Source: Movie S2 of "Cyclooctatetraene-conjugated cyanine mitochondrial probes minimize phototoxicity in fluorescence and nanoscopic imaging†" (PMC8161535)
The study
The authors make cyanine dyes for mitochondria that carry a triplet-state quencher, cyclooctatetraene, and test them against commercial MitoTracker dyes for light-induced damage, brightness and general toxicity in several kinds of live cell.

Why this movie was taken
It compares two red mitochondrial dyes in long super-resolution recordings. Live COS-7 cells were stained with 250 nM dye for 15 min, washed and imaged by 2D Hessian-SIM (561 nm, 7 W/cm², 7 ms exposure, resolution about 120 nm). Left panel: MitoTracker Red CMXRos. Right panel: PK Mito Red (Cy3 with two cyclooctatetraene groups). The panels show different fields. Grey level is dye fluorescence; both are cationic dyes that accumulate in mitochondria, and PK Mito Red loading depends on inner membrane potential. Final images are 10 per second; the printed clock runs from 0.0 s (frame 1) to 199.4 s (frame 1995), with distinct images probably about 0.5 s apart. Scale bar 2 µm. Contrast may have been adjusted over time, as in the matching figure; it is not stated whether both recordings have the same length.

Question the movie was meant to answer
How do mitochondrial shape, internal structure and fluorescence behave under continued illumination with each dye?

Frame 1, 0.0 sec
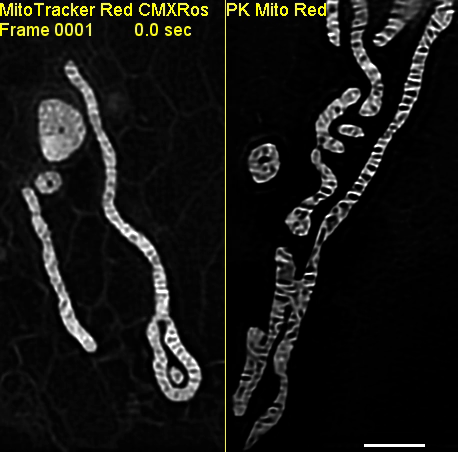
These are mitochondria in living COS-7 cells. In each one, a smooth outer membrane encloses an inner membrane folded into cristae, where the respiratory chain pumps protons and ATP synthase uses the resulting gradient. The matrix-negative potential draws in both cationic dyes. The movie probes what happens when excited dye enters its triplet state and passes energy to oxygen: the singlet oxygen formed can damage nearby lipids and proteins, potentially collapsing the potential and cristae. Cyclooctatetraene should drain that triplet state first.

At the start, both fields hold mostly elongated, intact mitochondria. With PK Mito Red, cristae cross the tubules as closely spaced rungs separated by dark matrix, and even the rounded mitochondrion has internal folds. One curved mitochondrion is pinched by a thin neck near its middle. With CMXRos, long tubules about 0.4 µm wide also show cristae, but the spaces between them are brighter, perhaps because its thiol-reactive group also attaches it to matrix proteins. One tubule ends in a loop around a small mitochondrion, while a body about 2 µm long is already swollen, with short folds along part of its rim and a grainy interior, so not every CMXRos mitochondrion begins as a normal tubule. A faint reticulum around them is probably ER carrying some dye. Retained dye suggests polarized membranes, most directly for PK Mito Red.

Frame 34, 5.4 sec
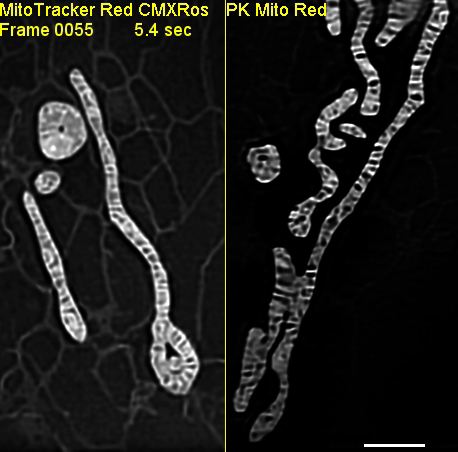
The CMXRos-loaded mitochondria are beginning to change shape, though their cristae persist. The shorter tubule contracts by roughly a tenth while its lower end swells. The loop's walls thicken and its opening shrinks to a small gap, bringing the enclosed mitochondrion against the wall; fusion cannot be judged. Most of this happens within about 4 s. Matrix swelling from early photodamage probably contributes, but cytoskeletal or ER forces could also reshape the loop.

The surrounding reticulum now shows polygons and three-way junctions, strengthening its identification as ER. It brightens about twofold relative to the mitochondria within 3 s, which a uniform display change would not produce. Some CMXRos may be leaving partly depolarized mitochondria for ER membranes, although mitochondria still hold most of the dye.

With PK Mito Red, mitochondria also move: the long tubule develops an angular bend, the lowest tip retracts and rounds, and the curved mitochondrion starts to push out a small point beside its neck. Yet sharp cristae and dark surroundings persist, so reshaping alone does not indicate damage.

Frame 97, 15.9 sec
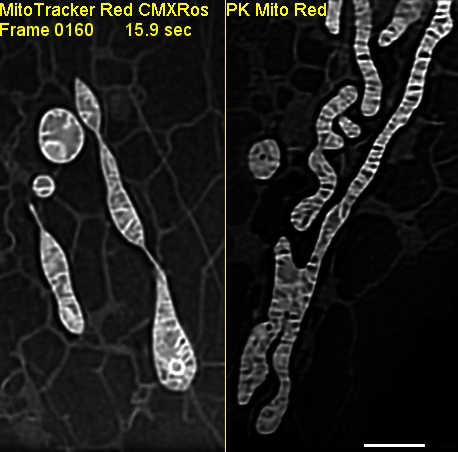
The CMXRos-loaded mitochondria now lose their tubular form, mostly in a burst after about 12 s. The long tubule pinches at two places into spindle-shaped beads joined by thin threads, and the shorter one draws its upper tip into a thread. Near-simultaneous constrictions across neighbours suggest pearling, in which matrix swelling raises membrane tension, more than ordinary Drp1-driven fission; the surviving threads show no completed division. In fibroblasts, exciting red dyes including CMXRos also causes pearling [PMC11853634], but calcium entry can do so too [PMC13627768]. Cristae are being remodelled: the swollen body has cleared to a bright rim with a few thick folds, the small round one keeps one partition, and the loop's opening has closed around its enclosed mitochondrion. Photodamage is the likely driver, though potential is not measured.

PK Mito Red mitochondria keep sharp cristae and show reversible tip extension. The curved mitochondrion pushes a point out from beside its neck and withdraws it by 15.9 s; the rounded one draws out a tip from about 9 s and snaps back after 14 s. A transient motor or ER pull would fit, but neither is labelled. A lower branch also merges its outline with the lobe alongside it. ER brightens about fourfold relative to the mitochondria between 3 and 16 s, so rising ER signal is not specific to CMXRos damage.

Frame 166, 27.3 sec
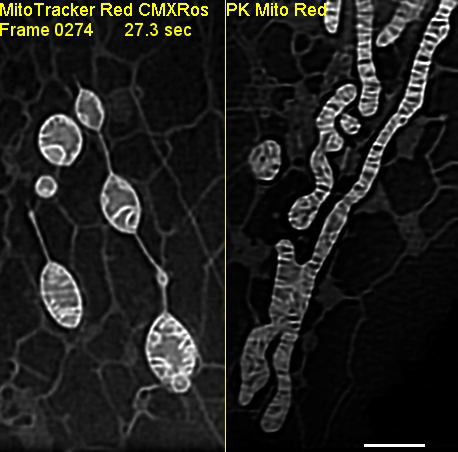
The CMXRos-loaded mitochondria complete their pearling as matrix swells and membrane draws in from the constrictions. The middle bead shortens from about 3.5 to 2.1 µm while widening by about half, and the threads lengthen; most of this occurs by about 21 s, then slows. If cross-sections are round, the shorter mitochondrion now holds at least twice its starting volume inside a similar surface area, as water entry would produce. The body that was swollen at the start instead rounds up to a smaller outline. A tiny bead remains midway along the lower thread, and the visible threads remain continuous, so fission is still not shown.

Cristae respond unevenly. The middle bead gathers thick arches at one end beside a cleared matrix, the lower body's folds retreat toward its rim, and the small round mitochondrion loses its partition, yet the shorter mitochondrion keeps many transverse cristae. Swelling therefore does not remove all folds at once. The mitochondrion enclosed by the closed loop now bulges from the body's lower edge, so it was probably overlapped or only partly surrounded.

PK Mito Red mitochondria bend, and one end rounds slightly, but they remain tubular with crisp cristae and no thread-and-bead transformation. Their ER keeps brightening relative to the mitochondria, so some dye probably redistributes here too.

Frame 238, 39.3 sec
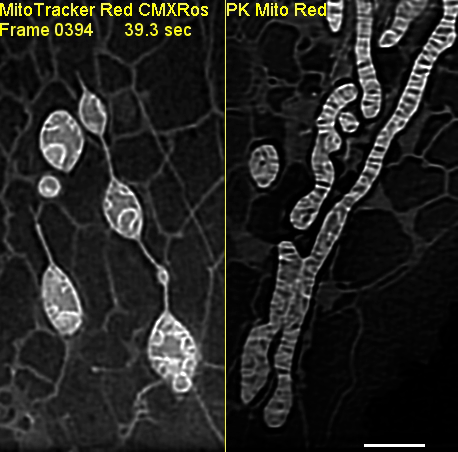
The CMXRos-loaded mitochondria now change mainly inside: swelling has nearly levelled off while the inner membrane keeps reorganizing. The shorter mitochondrion, whose ladder of cristae had survived pearling, loses most of its transverse folds from the upper and middle matrix, largely within the first 4 s. A grainy matrix remains, with a few stubs at the rim and one partition capping the lower end, so its cristae were delayed in failing rather than resistant. In the middle bead, the nested arches curl into a nearly closed ring, and small rings line the rim of the lower body. These could be detached, vesicle-like cristae or curved sheets cut by the optical section. Photodamage to cardiolipin or to the OPA1 and MICOS proteins that hold crista junctions could cause this, but neither is measured here.

The threads and their tiny bead persist, so pearling still has not become visible fission. PK Mito Red mitochondria do the opposite at one site: the thin neck that pinched the curved mitochondrion from the start opens to nearly full tubule width by about 34 s. That constriction was therefore reversible, although fusion of two touching ends could look similar. Elsewhere they shift slightly and keep sharp cristae, with the broad branch still the least regular.

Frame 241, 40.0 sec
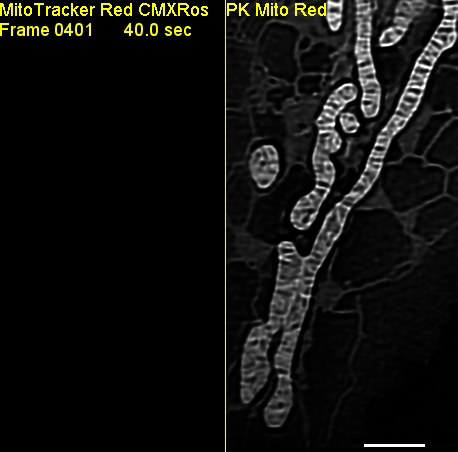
The CMXRos-stained mitochondria have not suddenly lost their dye; their recording almost certainly ends here. At 39.6 s, the swollen bodies, threads and ER are still bright and essentially unchanged, yet by 40.0 s mitochondria, ER and cytosolic background have all vanished together. Depolarization would move dye out into the cytosol and ER, while bleaching would fade the structures progressively, so neither explains complete blackness within 0.4 s.

The last CMXRos evidence is therefore of pearled mitochondria with disrupted cristae but continuous visible threads and substantial retained dye. That dye does not prove the potential survived, since CMXRos can bind protein thiols. Later rupture, fission or recovery remains unknown.

Over this brief interval, the PK Mito Red mitochondria keep their tubular shape and crisp cristae, with only slight shifts in them and the nearby ER. From here they can show how long this architecture lasts, but without a side-by-side CMXRos comparison.

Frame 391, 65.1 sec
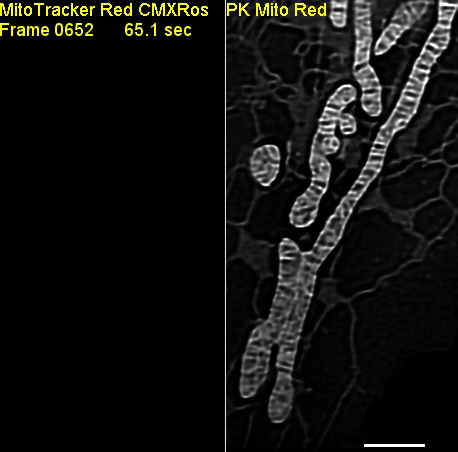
The PK Mito Red mitochondria stay dynamic and probably undergo a fusion. A small mitochondrion about 0.6 µm across, still separated from its curved neighbour at 44 s, meets it by 48.3 s and then remains attached as a side branch with a transverse crista. In mammalian cells mitofusins join the outer membranes, then OPA1 joins the inner ones, a step favoured by a membrane potential. Lasting contact fits fusion, but tight docking would look similar at this resolution, and matrix mixing is not measured.

The two lower branches also join along more of their length: the cleft between them retreats about 0.4 µm toward their tips, mostly between 44 and 56 s, as if an existing junction is widening. The upper tubule bends and narrows at one point, yet keeps cristae on both sides. This could be a mechanical kink or an early fission site; it has not divided. The rounded mitochondrion again becomes rounder and then longer while its folds rearrange, and ER tubules shift around it.

After 65 s, tubules and most sharp cristae persist, whereas CMXRos mitochondria were pearling by about 16 s. The movement therefore looks like ordinary remodelling rather than swelling damage.

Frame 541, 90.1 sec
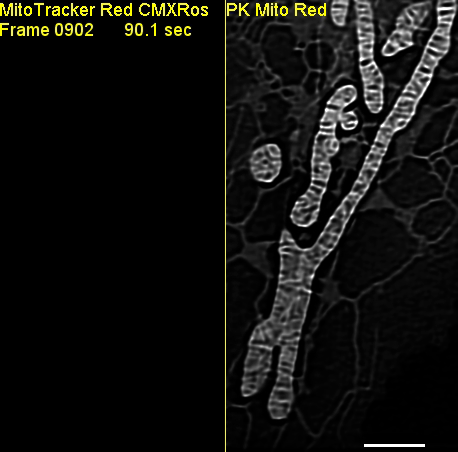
The PK Mito Red mitochondria keep remodelling locally without swelling or breaking up, as expected if their inner membranes remain functional. The broad branch's rounded upper end is drawn into a point between about 86 and 90 s. Such quick, one-sided deformation suggests pulling by a motor or an ER contact, since swelling would round the tip, but neither tether nor motor is visible.

The upper tubule's kink straightens while its narrow point persists undivided, favouring bending over an advancing fission site. The small side branch stays attached, now as a rounder knob on a slender neck; another 25 s of attachment supports fusion but cannot exclude docking.

Cristae remain sharp and mobile. The lowest tip, grainy at 65 s, now shows clearer transverse folds, so loss of visible order can reverse, though tilting through the optical section could contribute. The broad branch remains irregular. Nearby ER tubules extend and rearrange, so the surrounding cytoplasm also stays active.

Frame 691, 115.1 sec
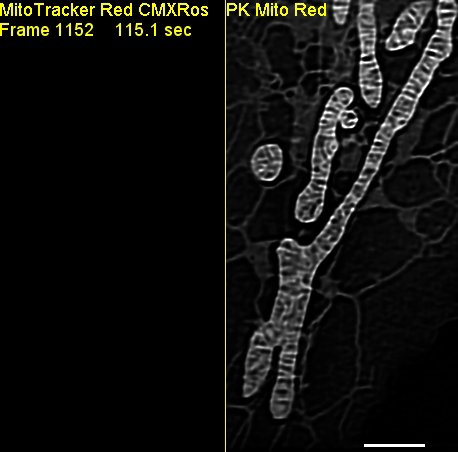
The PK Mito Red mitochondria continue local remodelling, some of it reversible. The broad branch keeps its pointed tip until about 103 s, then retracts by roughly 0.3 µm and is blunt by 111 s. A pulling force being released, with membrane tension rounding the end, would explain this and fits the earlier idea of a motor or ER contact, although neither is visible. The branch does not widen as the tip retracts, so matrix swelling is unlikely there.

The curved mitochondrion starts a slow contraction from about 95 s, shortening from about 5.0 to 4.8 µm end to end. Its hooked upper end straightens meanwhile, which alone would lengthen it, so membrane tension may be rising; it has not yet widened, so swelling is not shown. A ring-like crista appears in that upper end, and the lower bulb slims. The rounded mitochondrion's folds rearrange from a speckled pattern into clearer stripes. The side knob stays attached and the upper tubule's narrow point remains undivided, so neither fusion nor fission is settled.

Cristae near the branch point look grainier, perhaps from tilting, dimmer signal or early disorder, but sharp rungs persist elsewhere. After 115 s of imaging there is no pearling or matrix clearing, so any photodamage is still mild.

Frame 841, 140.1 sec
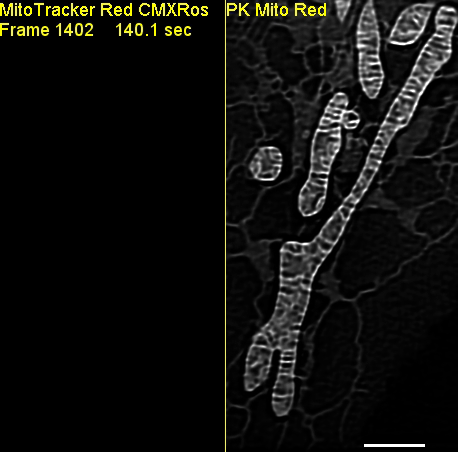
The PK Mito Red mitochondria remain intact, but several are now slowly rounding. The curved mitochondrion continues its steady contraction, losing nearly another tenth of its length (about 4.7 to 4.3 µm), and now widens by about a tenth at nearly constant outline area, as rising membrane tension or mild swelling would produce. The mitochondrion between the upper and long tubules changes from elongated to oval, gathering its folds into an arch. The long tubule's rounded upper end comes into view by about 125 s, and between about 136 and 140 s the upper tubule tapers to a point at the field edge, where its small neighbour has also become pointed. Retraction, pulling or fission just outside the field could contribute. The upper tubule's older narrow point largely disappears without dividing there, making an advancing fission site less likely.

The curved mitochondrion's upper ring-like crista gives way to transverse folds from about 127 s, showing that inner-membrane curvature can reorganize without permanent collapse, though tilting could contribute. Its middle and lower bulb look clearer between folds, and the rounded mitochondrion's folds shift toward its rim. Early photodamage is therefore possible, but sharp rungs persist along the long tubule, without thread-and-bead pearling. The side knob stays attached.

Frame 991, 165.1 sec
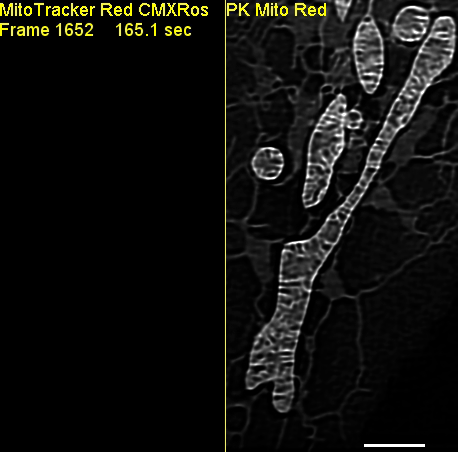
The PK Mito Red mitochondria now show a delayed, milder version of the rounding seen with CMXRos. From about 150 s, the upper tubule draws out a thin thread and becomes a spindle, and its neighbour rounds. The curved mitochondrion keeps contracting at the same slow pace, from about 4.3 to 4.0 µm, while its middle widens. Widespread rounding suggests matrix swelling or higher membrane tension, probably from accumulated photodamage, though cytoskeletal release could contribute.

Unlike in CMXRos mitochondria, abundant cristae persist. Folds even refill the curved mitochondrion's clearer middle and lower bulb, so the clearing there was not lasting, although the long tubule's widened upper end is less orderly.

The lower branches zip together in a sudden step, mostly between 157 and 160 s, moving their cleft about 0.7 µm toward the tips after a long period of little movement. Their separating walls largely disappear, suggesting membrane flow from the existing junction into a shared compartment, though overlap is possible. Fission remains unshown.

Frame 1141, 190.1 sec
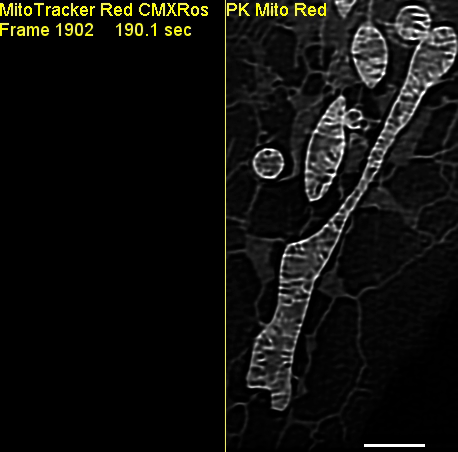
The PK Mito Red mitochondria continue their slow rounding, and the long tubule now shows early pearling. Its upper end swells into a bulb while the lower part of its slender midsection narrows, as expected if membrane tension drives matrix from the neck toward wider regions. The upper spindle shortens from about 2.4 to 2.0 µm as it widens, still trailing its thread. The curved mitochondrion smooths into a spindle about 3.7 µm long. The isolated rounded mitochondrion becomes nearly circular while its outline shrinks by about a tenth, so it may be rounding up out of the imaging plane rather than gaining volume. Progressive change in several mitochondria favours cumulative mild photodamage and raised tension, with or without swelling, over local pulling, though potential is not measured.

Cristae respond unevenly. The rounded mitochondrion beside the bulb gathers its folds into a few bold arches, recalling the CMXRos middle bead, and from about 178 s it touches the bulb, but a wall remains between them. The bulb looks grainy; yet rungs persist in the neck and curved mitochondrion. Even at 190 s, this is milder than CMXRos damage at 39 s.

The lower branches' cleft advances another 0.3 µm or so and no dividing wall reappears, supporting a merged compartment over overlap. The side knob stays attached, and no fission is seen.

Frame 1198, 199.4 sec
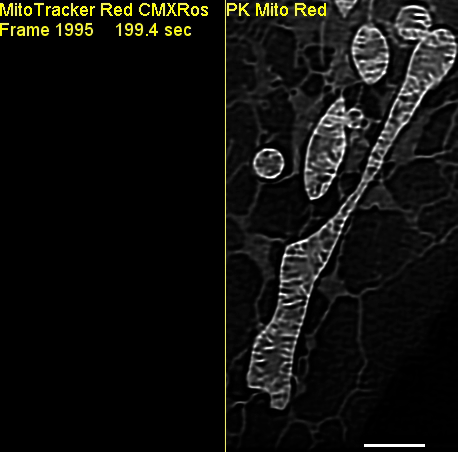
The long PK Mito Red mitochondrion continues its slow pearling: its neck thins to about 0.3 µm along a longer stretch, and the bulb above retracts slightly. Gradual thinning still fits matrix moving under membrane tension into the wider regions, and the neck remains continuous with no fission. The upper spindle shortens only slightly more, to about 1.9 µm, keeping bold transverse cristae.

From about 195 s, bright folds in the curved mitochondrion line up with the side knob's neck. This suggests continuous inner membrane and modestly favours fusion, though overlap remains possible. The merged lower branches show clearer rungs at both walls with a grainy centre, and their cleft barely moves.

At 199 s these mitochondria are rounding but retain dye and many cristae, whereas CMXRos mitochondria had pearled by 16 s and lost many folds by 39 s. Triplet quenching probably delays photodamage rather than abolishing it, though one field per dye, without measured potential or singlet oxygen, cannot prove that.

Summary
Mitochondria keep their cristae folded inside a smooth outer membrane, and their membrane potential draws in both cationic dyes. Under illumination, excited dye can generate singlet oxygen that damages these membranes.

CMXRos-loaded mitochondria began as mostly tubules with cristae, although one was already swollen. They thickened by 5 s, pearled into beads joined by thin threads mostly between 12 and 21 s, and lost many folds by 39 s. Swelling that raises membrane tension is the likely cause. Their recording appears to end at about 40 s.

PK Mito Red mitochondria bent, extended and withdrew pointed tips within the first 16 s, reopened a pinched neck by 34 s, gained a side knob by 48 s through probable fusion, and reorganized cristae. A slow contraction began at about 95 s and became widespread rounding and tapering from about 136 to 150 s. Two lower branches merged further at 157 to 160 s, and the long tubule formed a bulb and narrowing neck by 190 to 199 s. Abundant cristae remained. No completed fission was seen with either dye.

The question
The movie answers partly: clearly for shape and cristae in these two fields, weakly for fluorescence. CMXRos mitochondria had pearled by 15.9 to 27.3 s and lost much of their cristae order by 39.3 s. PK Mito Red mitochondria stayed largely tubular with sharp rungs at 65.1 s, contracted slowly from about 95 s, rounded visibly from about 140 to 165 s, and still held many cristae at 199.4 s. Protection therefore looks like delay, not immunity.

Both dyes remained visible while recorded, but mitochondrial brightness on display stays nearly constant, as if contrast was adjusted, which prevents a bleaching comparison; the black CMXRos panel after 40 s is not dye loss. ER brightened relative to mitochondria with both dyes during the first 30 s, so some redistribution is likely in both. One field per dye, unmeasured potential and no unilluminated control limit the causal claim.

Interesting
First, shape and cristae fail separately. The shorter CMXRos mitochondrion kept its ladder of cristae after pearling, then lost most of it between about 27 and 39 s. Crista junctions may fail later than swelling begins. I am confident of the order in this mitochondrion, less so of the cause. Imaging labelled MICOS or OPA1 alongside a potential sensor would test it.

Second, the PK Mito Red branches zip together in steps, their cleft moving about 0.4 µm near 50 s and about 0.7 µm within roughly 4 s near 158 s. An existing junction may widen as membrane tension rises, without new fusion. Merging is likely, the mechanism uncertain. Photoactivated matrix GFP, three-dimensional imaging and mitofusin knockout cells could test it.

Third, CMXRos pearls stay joined by continuous threads, one holding a tiny bead, until recording ends. The bead could be trapped matrix, a nucleoid or an ER contact; I am guessing. A continuous outline does not prove that both membranes are continuous [PMC13627768]. Matrix-GFP photobleaching would show whether the beads still exchange contents, and Drp1, DNA and ER labels would show what occupies these sites.

